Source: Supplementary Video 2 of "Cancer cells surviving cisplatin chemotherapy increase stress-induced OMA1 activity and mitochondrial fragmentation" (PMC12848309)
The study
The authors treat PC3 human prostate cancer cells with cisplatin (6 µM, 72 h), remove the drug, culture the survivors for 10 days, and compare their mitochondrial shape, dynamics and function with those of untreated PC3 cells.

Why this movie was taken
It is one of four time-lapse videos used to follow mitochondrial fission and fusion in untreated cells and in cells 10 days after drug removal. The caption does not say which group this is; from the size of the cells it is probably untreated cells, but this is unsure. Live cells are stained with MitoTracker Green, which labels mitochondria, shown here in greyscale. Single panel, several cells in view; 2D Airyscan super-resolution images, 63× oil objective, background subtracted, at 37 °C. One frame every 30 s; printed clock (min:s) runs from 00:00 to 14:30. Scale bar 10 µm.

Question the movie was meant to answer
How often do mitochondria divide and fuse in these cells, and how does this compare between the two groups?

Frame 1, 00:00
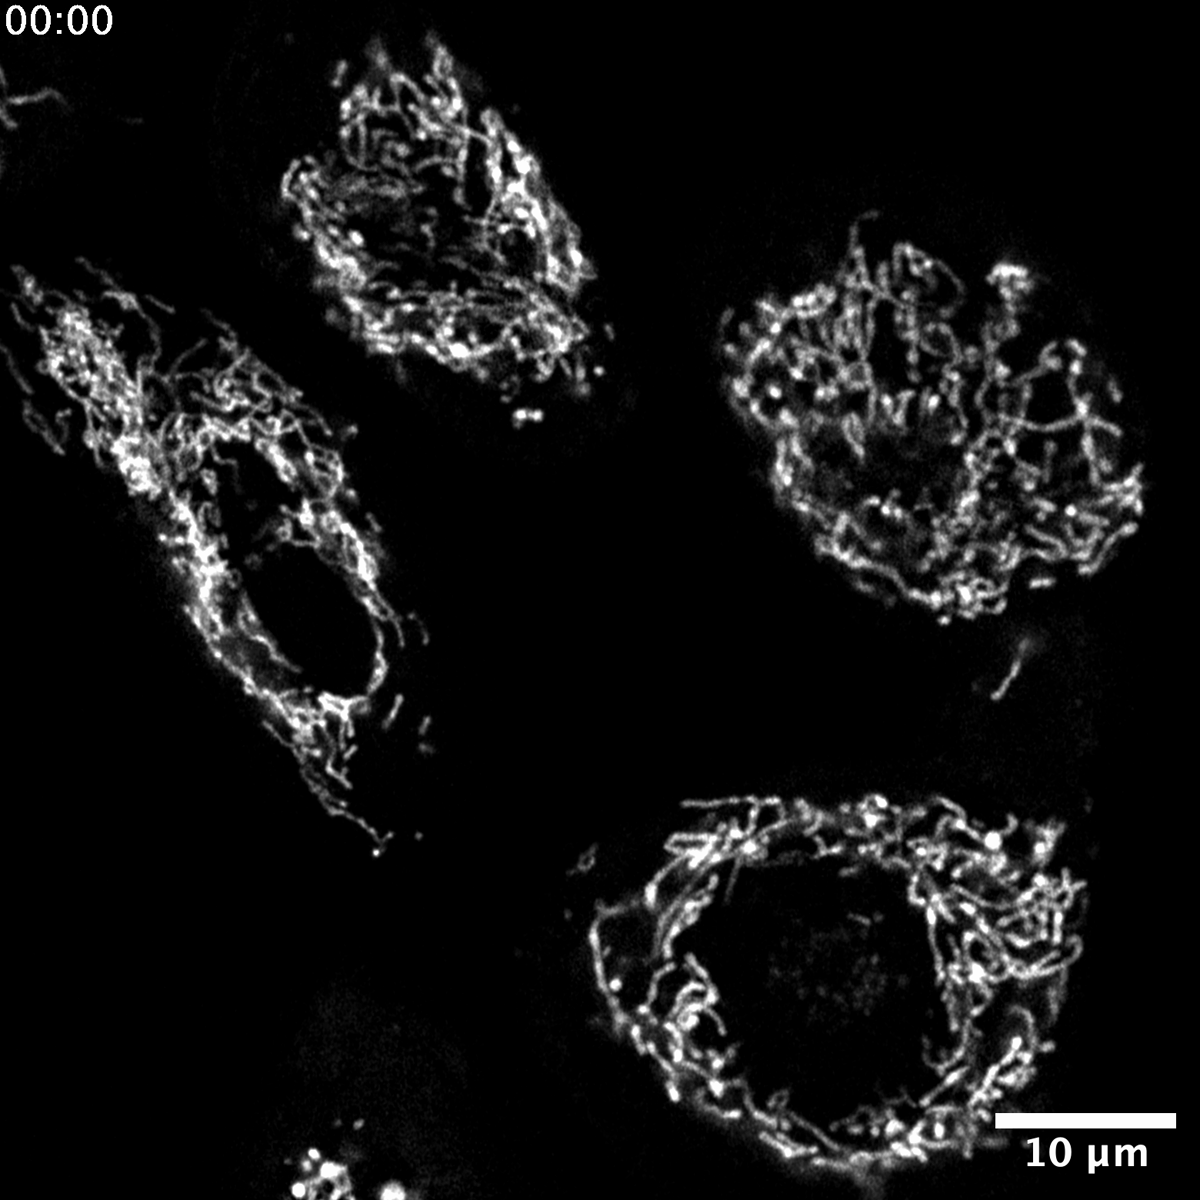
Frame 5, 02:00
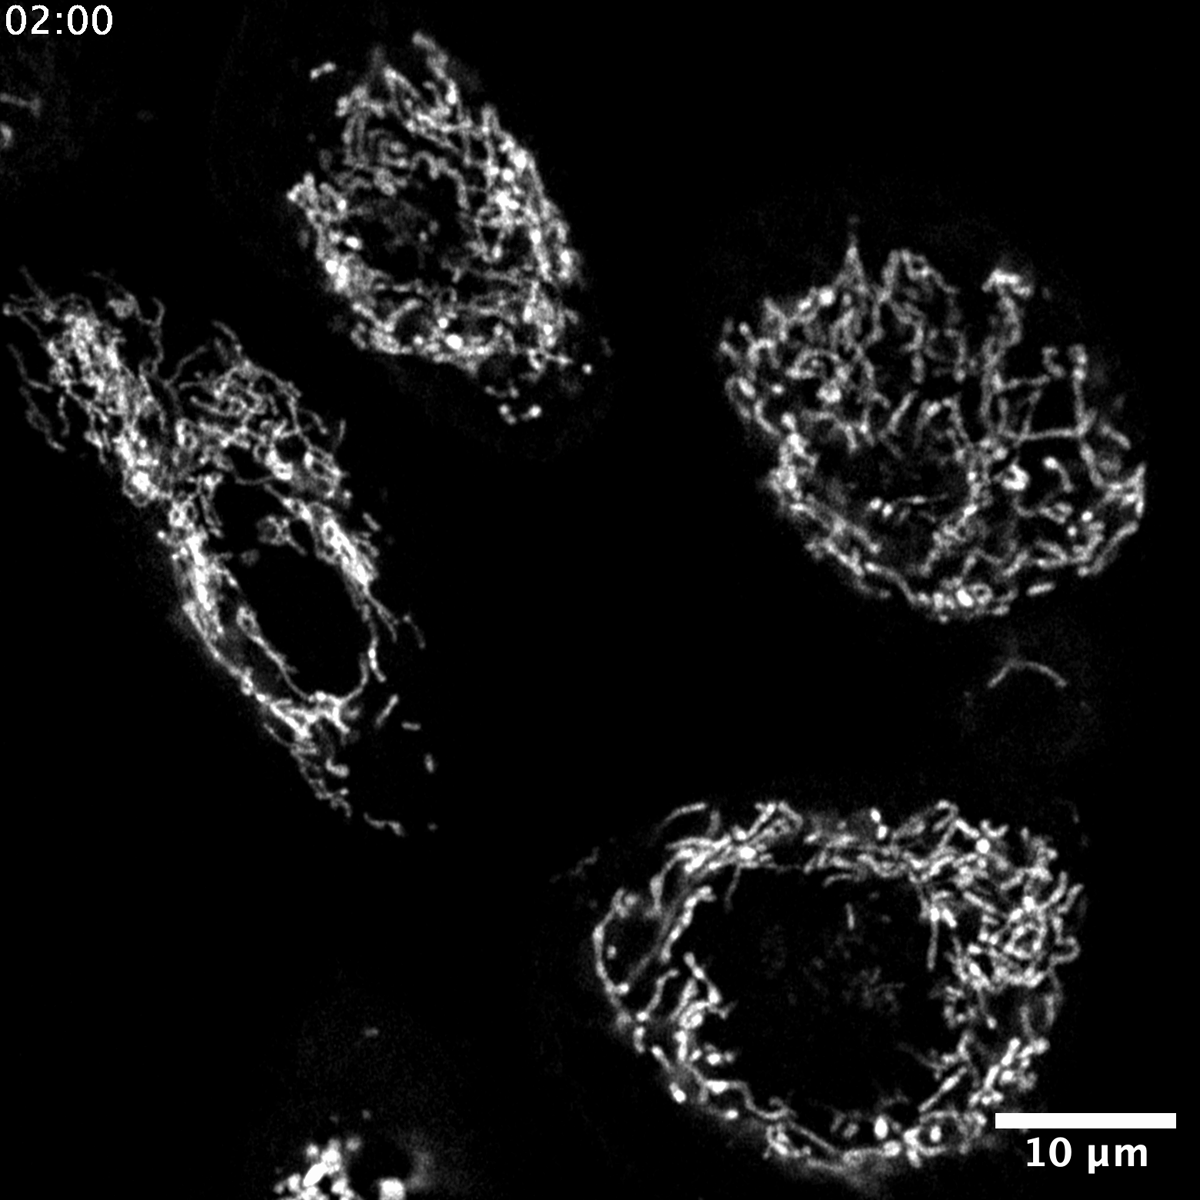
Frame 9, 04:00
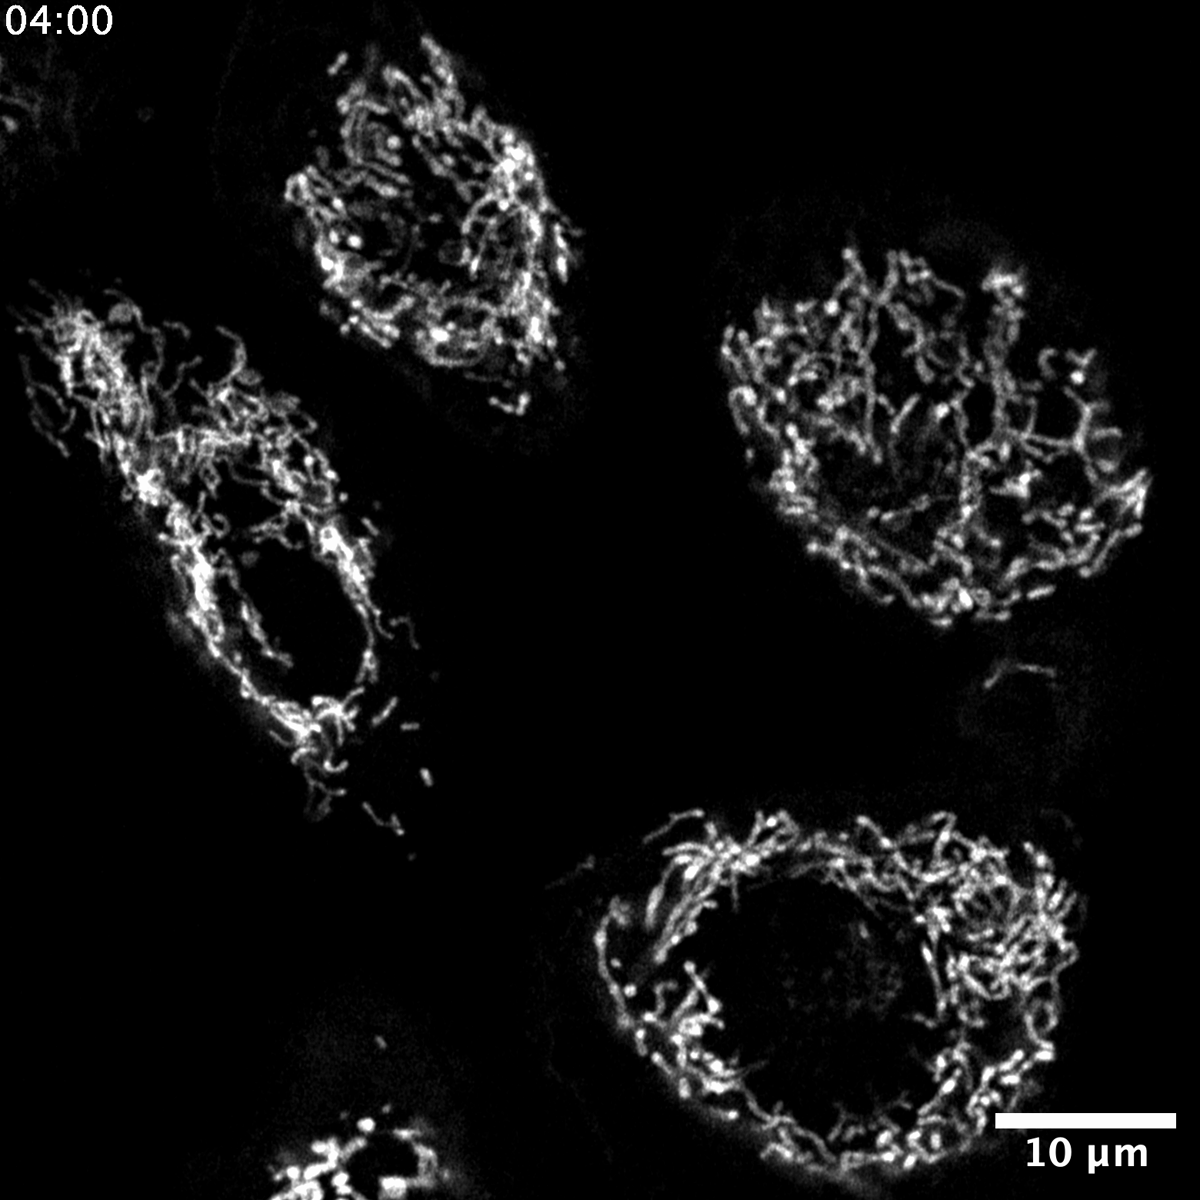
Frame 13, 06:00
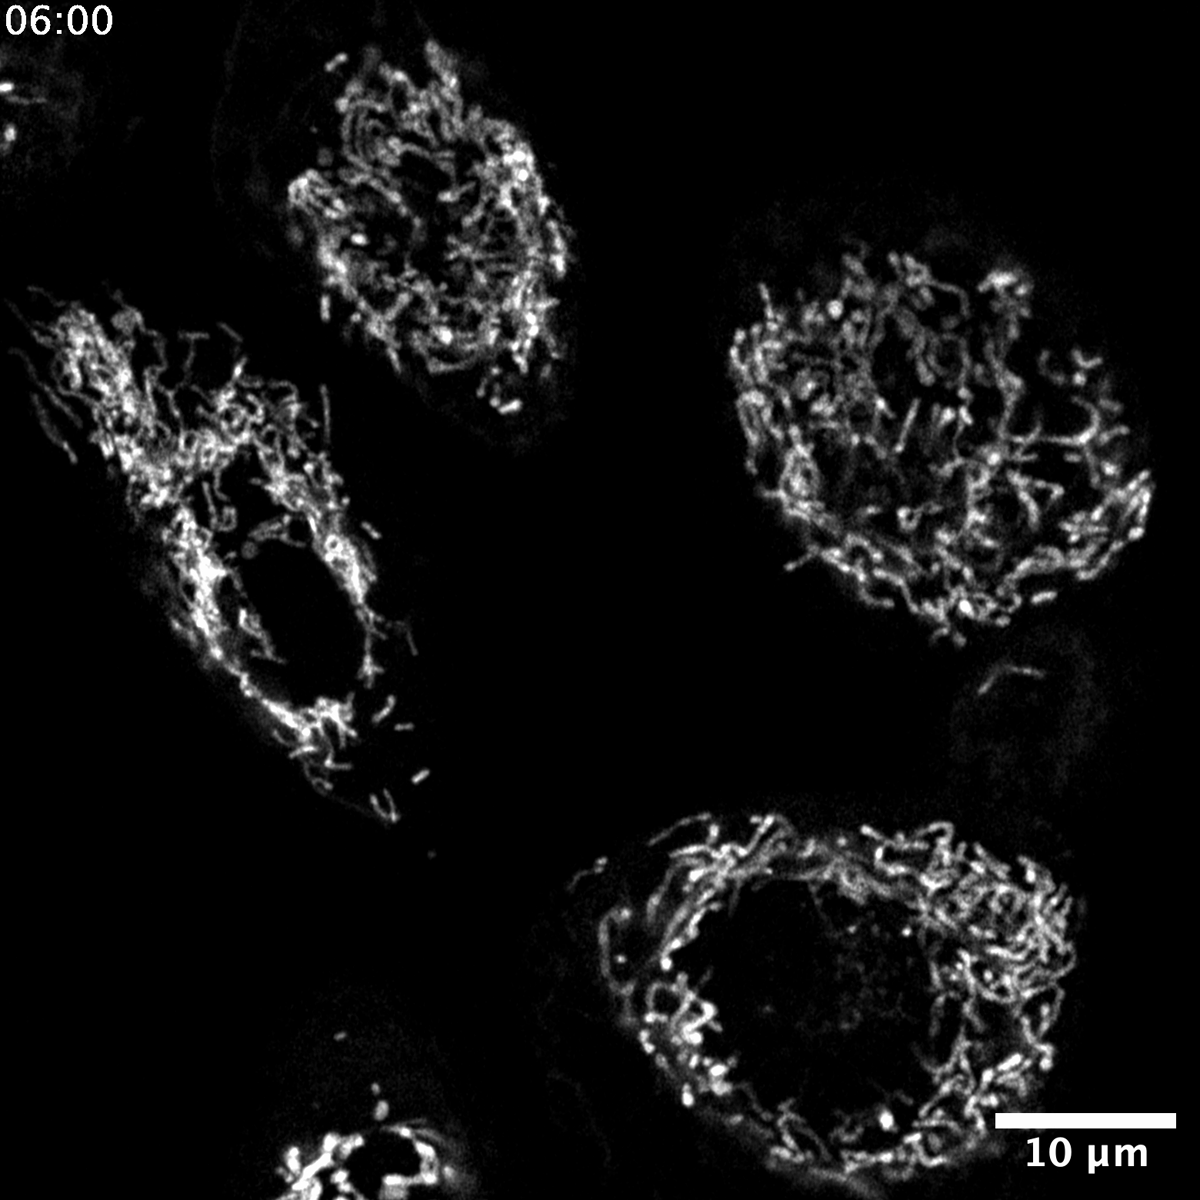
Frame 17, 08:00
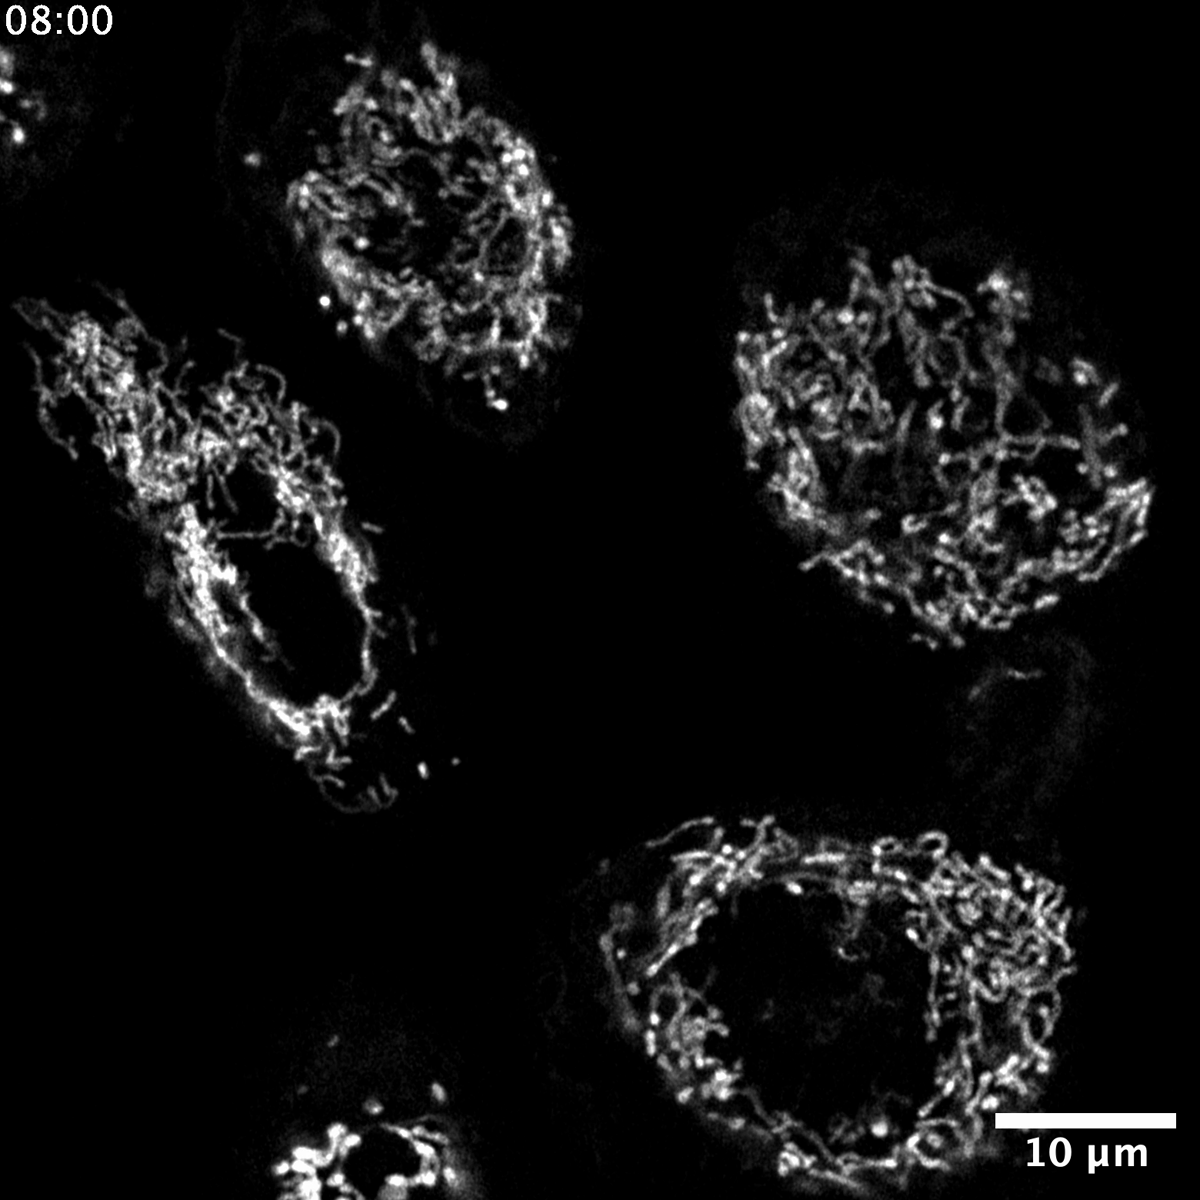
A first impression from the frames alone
Three separate peripheral cells come into view during the same 14 minutes. The frames show three unconnected bodies gaining visible mitochondria over the same period. The bottom cell goes from a few round bodies to a ring of rods. The upper-left cell goes from a faint thread to bright rods. The ghost body goes from one rod to a dim ring with extra mitochondria. Unconnected cells are unlikely to do this independently. Inference: the focal plane probably drifts upward into taller or rounder cells, or all cells round up together. Either would cut tubules crosswise in the large cells, so the apparent shortening cannot be read as extra fission. This bears directly on any fission and fusion counts from this movie.

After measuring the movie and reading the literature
Edge cells brighten separately; upward focus drift unsupported
Two of three bodies at the picture's margins gain mitochondria, but at different times, while the third mainly loses its one long mitochondrion, so a single upward slide of the focus is a poor explanation, though without depth images a slow slide cannot be ruled out.

First, the limit: the tests that would settle this (depth stacks, beads or a reflection image of the glass) cannot be run on the file. A single spot tried as a glass marker was unusable.

The question was whether three unconnected bodies come into view together because the focal plane rises, making mitochondria in the large cells only look shorter.

Two of three bodies do gain mitochondria. In the bottom cell in-focus area doubles by mid-movie, then declines slightly. In the upper-left cell it more than triples, mostly late, with rods entering from the picture edge. The ghost differs: its one long tubule breaks and fades while its diffuse ring brightens; two small spots arrive only about frame 25.

The timing does not match. Half-change falls at frames 6 (bottom), 22 (upper-left), 11 (ghost haze) and 26 (ghost spots), and step-to-step changes are uncorrelated in all three main pairs. Against this, the slow trends do co-vary, and the upper-left gain tracks end density in the right cell closely (r=0.92). Any two steady trends would do so, but smooth drift cutting cells of different height could too. Gains and losses coexist in all four movies, though those may have focus changes of their own.

The upward direction is poorly supported. A rising plane should lose thin cell edges near the glass; in three of four edge patches the dim signal rose and in one it fell. Shared rounding-up is disfavoured by stable or growing dim footprints, except the left cell, which shrank. A small downward shift fits several signs and remains possible.

In the large cells, tubule ends per skeleton length rise in four of four (+14 to +31%), as do object counts. Yet median length falls in only two of four. Dimming accounts for part of the left cell's rise, and strong blur for part in the top and left cells. So 'more pieces and ends' is seen, in these four cells only; shortening is not established, and the cause is untested. The other three movies change by -4 to +7%.

The paper counts events from 2D images with Mitometer and mentions no focus check for live imaging; Fig. 4 pools rates without a within-movie trend. That single-plane imaging needs focus control is standard advice (PMC12925548).

Verdict: a sampling effect of single-plane imaging, most likely separate entries by different cells. Common upward drift is not supported, but slow drift is not excluded. Caution about event counts stands. Interest is low.

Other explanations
1) Upward focal drift, about 12%. Predicts loss of thin cell edges near the glass. In 3 of 4 edge patches the dim signal rose (lower cell left 0.52 to peak 1.45 at frame 25, ending 0.79; top cell left 0.79 to peak 1.48, ending 1.10; right cell top 2.58 to 3.94); in 1 of 4 (top cell lower right) it fell from 1.5 to 0.44. Fine threads are seen in the lower cell's edge from about frame 5. Caveat: spreading or diffuse stray light could also brighten the patches. For it: level correlations above; left-cell footprint shrinks 115,177 to 104,230 px, and the top cell's at the lowest threshold 113,925 to 109,093. 2) Small downward drift, about 20%. Fits brighter edges, wider ghost haze, a slightly smaller nuclear hole in the lower cell (44,808 to 41,092 px, frames 13-30, unreliable when the ring is open), and loss of the ghost tubule. Against: different onsets, constant sharpness. 3) All cells rounding up together, about 8%. Against: merged right and lower footprint grows 295,146 to 339,026 px and the top cell's does not shrink at that threshold (97,464 to 101,086); for: left cell shrinks. 4) Threshold or display artefact, about 5%: dimming and background controls argue against. 5) Light stress in the large cells: untested; it concerns the extra ends, not the appearances.

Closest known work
Nearest opened: PMC12925548 (passages), a single-plane live mitochondrial imaging protocol that marks autofocus as critical and lists drift as a limit; same concern, different tissue, no multi-cell appearance analysed. What is left as new: only this file-specific check, which is not a biological finding. Also opened (passages): PMC7773280 (3D event localiser; no match for '2D' or 'drift'), PMC10184899 (says Mitometer tracks centres of mass), PMC11853634 (light-induced pearl-necklace mitochondria, absent with MitoTracker Green), PMC8114953 (phototoxicity review, cell rounding as a read-out), PMC12464782 (phototoxic mitochondrial dyes). None reports this case.

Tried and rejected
First boxes for ghost and upper-left included neighbouring cells; redrawn. A ghost-rod box below y=715 missed the rod; re-measured, where frames 1-5 still fail because the rod touches the right cell. Nuclear-hole area unreliable when the ring is open. First drift script failed, rerun. Right and lower footprints merge. The spot between the upper-left and top cells fluctuates 8 to 40 and is not a usable glass marker. Median object length was too noisy to confirm shortening. Not possible here: z-stack, beads, glass reflection, known-drift positive control.

